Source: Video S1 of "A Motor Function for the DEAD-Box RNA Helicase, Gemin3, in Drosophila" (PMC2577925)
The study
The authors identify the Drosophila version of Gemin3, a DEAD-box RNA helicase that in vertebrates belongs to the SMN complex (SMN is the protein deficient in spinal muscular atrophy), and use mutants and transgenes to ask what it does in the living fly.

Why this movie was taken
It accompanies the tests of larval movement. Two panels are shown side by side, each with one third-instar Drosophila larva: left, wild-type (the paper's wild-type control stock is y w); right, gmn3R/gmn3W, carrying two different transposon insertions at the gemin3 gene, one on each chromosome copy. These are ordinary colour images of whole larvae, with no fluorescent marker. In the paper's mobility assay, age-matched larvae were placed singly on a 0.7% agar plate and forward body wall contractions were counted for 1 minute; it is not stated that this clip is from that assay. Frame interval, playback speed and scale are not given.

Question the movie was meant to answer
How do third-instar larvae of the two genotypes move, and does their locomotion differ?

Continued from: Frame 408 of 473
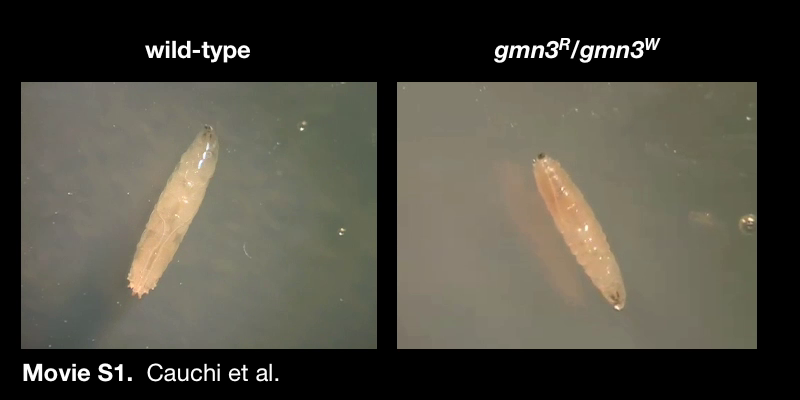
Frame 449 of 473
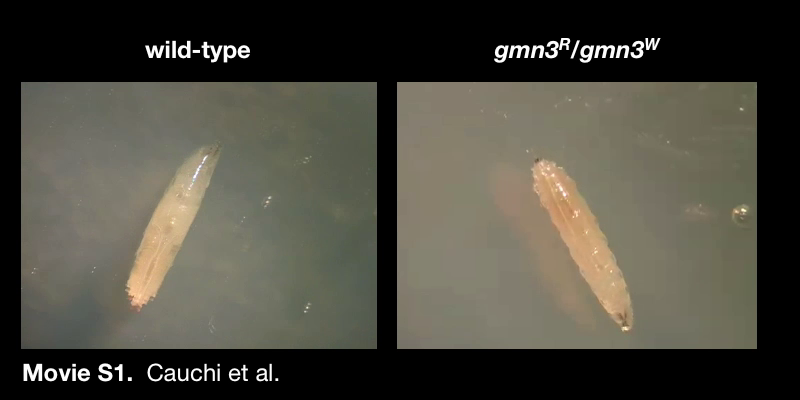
The wild-type larva sends out a seventeenth and an eighteenth stride. Against the bubbles, head and tail advance about 15% of a body length almost together by about frame 416. The ends then hold until about frame 429 while the wave runs forward along the body wall. In the next stride the tail tip tucks in and the head is rounded near frame 435; both ends advance together, by about a fifth of a body length, and by frame 442 the head is extended with mouthparts exposed, bending slightly as if adjusting its heading.

The *gmn3R/gmn3W* larva brings its seventh wave to the head and completes the thrust. The moving segments cross the front third by about frame 420, with both ends in place. The head rounds up, its mouthparts sinking inward, then extends by about 16% of a body length, mostly between frames 429 and 440, with paired dark mouthparts protruding. The black-tipped tail follows by only about 5% so far, its nearby folds bunching as posterior segments probably shorten. This thrust comes about 60 frames after the last and about 50 after the tail pull that began its wave. Reach is again near wild-type; the wave is what takes long. The cause remains unresolved.

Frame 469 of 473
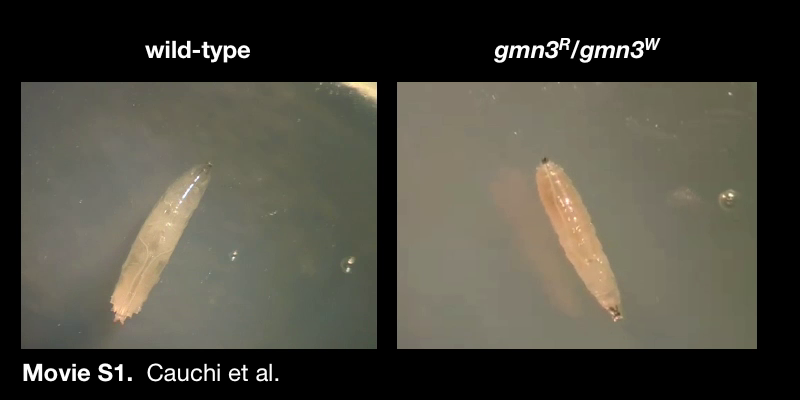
The wild-type larva sends out a nineteenth stride about 23 frames after the last, its usual interval. Against the bubbles, its tail starts forward by frame 452, then head and tail advance together until about frame 460, each gaining a little over a fifth of a body length. The head then holds its place and the tail tip re-extends. The tracheal bends straighten at the rear while the middle stays kinked, so the contraction wave is probably still moving headward.

The *gmn3R/gmn3W* larva completes the tail phase of its last thrust and so starts an eighth wave. Its black-tipped end is drawn in by about 13% of a body length, mostly by frame 462, and the bunching then shifts forward from the rear segments. Its mouthparts retract and re-emerge, and the head gains only about 4%, resembling the small extension at frame 336.

I count nineteen wild-type strides against seven mutant thrusts of similar reach. In the mutant a wave takes about 50 of each 66 frames to go from tail to head, against about 20 of 23 in wild-type. If playback speeds match, the mutant is slow mainly because its waves spread slowly, with a smaller part from longer gaps between them; one larva per genotype cannot place the defect in neurons, synapses or muscle.

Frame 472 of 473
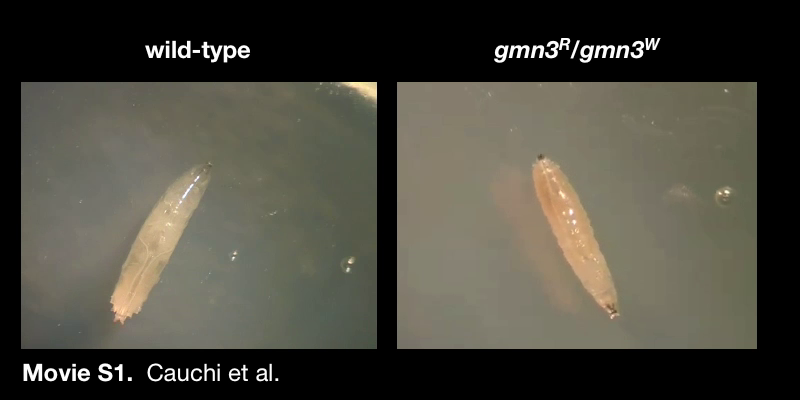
Neither larva makes a measurable stride in these last three frames. The wild-type panel has reached a held final image: larva, bubbles and surface highlights are unchanged from frame 469 on, with the tracheae still kinked mid-body and the tail tip out. The stillness shouldn't be read as a muscle pause.

The *gmn3R/gmn3W* larva holds its tapered, mouthparts-out head and its tail in place. Its small backward displacement, mostly shared by the bubble and agar specks, is field drift, with no clear change in body length. Its eighth wave has left the tail and is still short of mid-body, so held ends are expected at this point of its cycle.

The movie therefore ends with the same comparison: this mutant produces complete strides of near-normal reach, but each wave takes far longer to cross the body. Without the playback speeds or more larvae, the size of the defect and its neural or muscular origin stay open.

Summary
A crawling larva shortens its body-wall segments in a wave from tail to head, while mouthparts and denticles grip the agar and fluid pressure re-extends the front. The wild-type larva makes nineteen strides by frame 469, usually one every 23–24 frames, each about 15–25% of a body length. In most strides head, tail and inner organs shift together, and the wall wave then runs forward in about 20 frames, so the next stride starts almost as the wave reaches the head (frames 173–182, 187–214). The first waves are less regular, and a turn around frames 304–327 briefly stops the rhythm.

The *gmn3R/gmn3W* larva crawls forward, led by the end with the retractable mouthparts. It makes seven head thrusts (near frames 40, 116, 184, 252, 308, 377 and 436). Each follows a wave that leaves the black-tipped tail and takes about 50 frames to reach the head, which rounds up, retracts its mouthparts and then thrusts. The tail follows some 10–30 frames later and starts the next wave. Each full stride gains about 23% of a body length. From frame 469 the wild-type panel is frozen.

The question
The movie answers this partly. Both larvae use the same tail-to-head wave and similar stride length, but per frame the wild-type larva strides nearly three times as often and travels about 4.3 body lengths against 1.7. The mutant's apparent pauses (for example frames 148–173, 272–300 and 336–363) are mostly waves in transit. Roughly two-thirds of its longer cycle is slower wave travel, the rest a longer gap between head thrust and tail pull. The difference is clear between these clips, but an actual speed defect requires matching playback rates, which are not given. For scale, third-instar strides elsewhere lasted about 1.1 s (PMC9199175). One larva per genotype cannot establish a genotype effect, or separate neural, synaptic, muscular or growth causes.

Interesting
1. The wave itself is slow. In healthy larvae, crawling slows mostly by lengthening the gap between waves (PMC10409504). Here travel more than doubles too, which suggests a problem in passing activity or contraction from segment to segment. Silencing sensory feedback neurons slows crawling waves in other work (PMC3247229), so poor feedback, circuits, synapses and muscle are all candidates. I'm confident of the pattern per frame, not of the cause. Timed recordings of many larvae, motor-circuit and muscle calcium imaging, and tissue-specific *gemin3* rescue could test it.

2. The piston step is split. The mutant's head thrusts well before its tail follows, so its body lengthens by 10–15% in each cycle (frames 37–75, 246–272, 304–332), whereas wild-type length stays nearly constant except while turning. This doesn't depend on playback speed. It may simply accompany slow crawling; wild-type larvae slowed to the same rate would be the control.

3. Stride length is spared. Near-normal reach argues against gross muscle failure, with moderate confidence. Force measurements or nerve–muscle recordings could show whether weak contraction is being offset by longer cycles.

